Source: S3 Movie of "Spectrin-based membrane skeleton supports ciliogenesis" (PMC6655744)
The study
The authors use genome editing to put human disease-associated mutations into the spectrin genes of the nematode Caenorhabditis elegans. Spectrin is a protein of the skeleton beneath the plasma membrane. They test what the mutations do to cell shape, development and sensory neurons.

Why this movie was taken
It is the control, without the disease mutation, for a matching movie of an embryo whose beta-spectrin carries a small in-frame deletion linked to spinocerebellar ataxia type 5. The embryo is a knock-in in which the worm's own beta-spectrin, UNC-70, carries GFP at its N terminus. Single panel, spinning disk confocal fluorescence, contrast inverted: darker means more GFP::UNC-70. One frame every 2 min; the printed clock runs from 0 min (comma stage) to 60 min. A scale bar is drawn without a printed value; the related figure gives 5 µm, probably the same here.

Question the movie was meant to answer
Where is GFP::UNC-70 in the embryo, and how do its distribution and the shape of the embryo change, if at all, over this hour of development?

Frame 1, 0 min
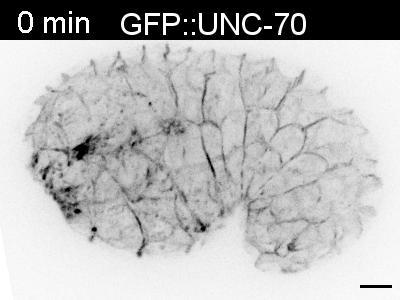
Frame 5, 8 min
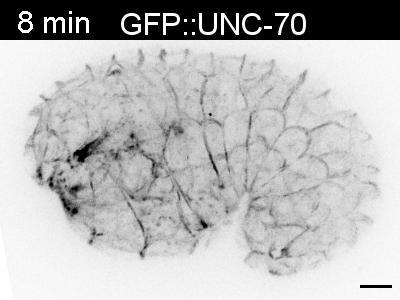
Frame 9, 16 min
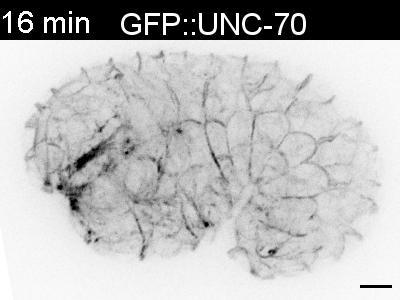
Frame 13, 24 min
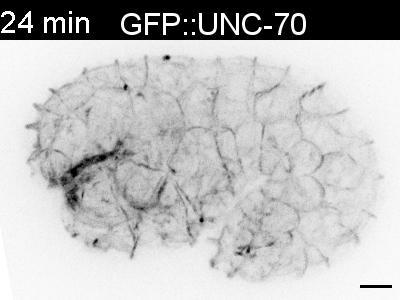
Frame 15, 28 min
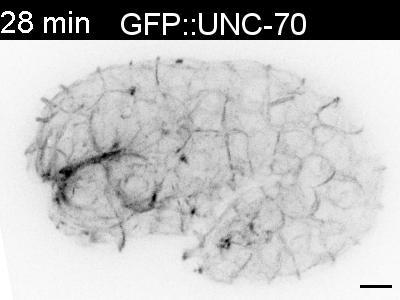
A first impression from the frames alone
Dorsal border spikes shrink to dots or vanish, so cell fusion may explain part of the border fading. Frames: at 0 min the back carries a row of clear spikes. By about 30 min many over the trunk are shorter, and by 60 min mostly small dots remain. My notes considered dilution, thinning and bleaching. Established knowledge: dorsal epidermal cells fuse into the hyp7 syncytium during embryonic elongation, which removes lateral membranes. Inference: fusion could dismantle the spectrin-lined borders, while epidermal thinning would shorten them without removing them. The timing of fusion in this embryo is unknown.

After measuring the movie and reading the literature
Spectrin-lined skin borders shrink along embryo's back
In one normal worm embryo the spectrin-lined walls between skin cells along the back become shorter and fainter over an hour, mostly in step with walls elsewhere; one of ten was lost early, which fits, but does not prove, the known merging of these cells.

The cause cannot be tested here: there is no junction marker, membrane marker or fusion-blocked embryo, and the one specificity check available went against fusion as the main cause. In this embryo lateral borders, which include seam borders that do not fuse, fade about as much as the dorsal rim; their ratio is 0.83 at the start and 0.89 at 36 min.

The observation itself stands. The back starts with a row of short dark spikes, each a wall between two dorsal skin cells seen edge-on. About ten are counted to 24 min and seven at 26-30 min. Of ten followed, seven are shorter at 32-36 min, one (E) falls to the level of random positions, one (D) is replaced by a dot, and one (J, seen to 30 min) does not shorten. After 38 min the embryo moves, so the small dots left at 60 min are real as an appearance but do not show which walls were lost. Four blank frames were left out.

Most of the change looks general. Seven of the eight spikes whose contrast was followed to 36 min end at 0.53-0.70 of their early contrast, as expected from flattening of the skin or dilution. E, at 0.24, stands apart. Simple bleaching is unlikely, since the body signal recovers while the spikes do not.

Fusion remains a fair explanation for E and possibly D. The same laboratory showed 15 dorsal borders falling to about four in this interval, and none lost in eff-1 mutants. A review describes an anterior-to-posterior wave, and fading here runs broadly front to back (seven spikes, rank correlation 0.88). But E goes before three spikes lying in front of it, and rotation could also remove one wall from view.

The mutant beta-spectrin embryo repeats the loss, one of one testable movie. Its dorsal borders go from six to nine down to two to four between 26 and 38 min, and there the lateral band does not fade. That favours a dorsal event, in conflict with the main movie. The alpha-spectrin movies show no edge-on row.

The source paper prints the stills (Fig 1F) and the comma-stage row (S2 Fig); S3 Fig is larval. I found no comment on the spikes. Seen: shortening, one loss, one dot. Untested: why. What is new is small: beta-spectrin borders fading during an hour in which fusion is already documented.

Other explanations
1. Flattening or dilution alone, no fusion contribution (about 30%). For: dorsal and lateral ridge strength fall together; seven spikes cluster at 0.53-0.70. Against: E at 0.24 (1 of 8), and S4, where only the dorsal side falls.
2. Bleaching (about 5% as main cause). For: body signal falls 22% early. Against: it recovers while spikes do not; I is constant to 26 min.
3. Rotation or focus (about 15% as main cause before 38 min, likely the larger part after). For: borders shift against the outline, late streaks. It could by itself explain E.
4. Spectrin leaves membranes that persist (about 10%). Not distinguishable without a membrane marker.
5. The dots are vesicles, corpses or neuronal structures and not border remnants. Open: only D (1 of 10) shows a spike-to-dot series, and similar dots occur elsewhere.

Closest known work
PMC5612239 (opened): nearest. Same laboratory, same interval, 2-min sampling; dorsal hyp7 borders (DLG-1) vanish from comma to twofold, not in eff-1. Left as new: only that the UNC-70 label at dorsal borders shortens and fades in the same hour, without proof that it is the same event.
PMC7151205 (opened in part): dorsal fusion wave, anterior to posterior; no spectrin at these borders in the passages read.
PMC10308243 (opened): UNC-70 basolateral in the larval vulva; earlier embryo work at cell contacts cited; no embryonic time course.
PMC12772960 (opened in part): EFF-1-dependent hyp7 formation; no spectrin in the passages read.

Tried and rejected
Dorsal-specific fading in the main movie: tested against a lateral band and not found; the band is regional and is not a set of tracked seam borders. Bleaching as the main cause: unlikely. Thin-band counting in S4: missed visible spikes, replaced by a deeper band, so the S4 count rests on a band chosen after the first failed. Integrated D signal: contaminated by the header at 0-8 min. G and H loss at 44 min: movement, not used. S1 and S2 as controls: no edge-on spike row. Earlier reading that fusion explains the pattern with 70-80% likelihood: lowered after the lateral control.

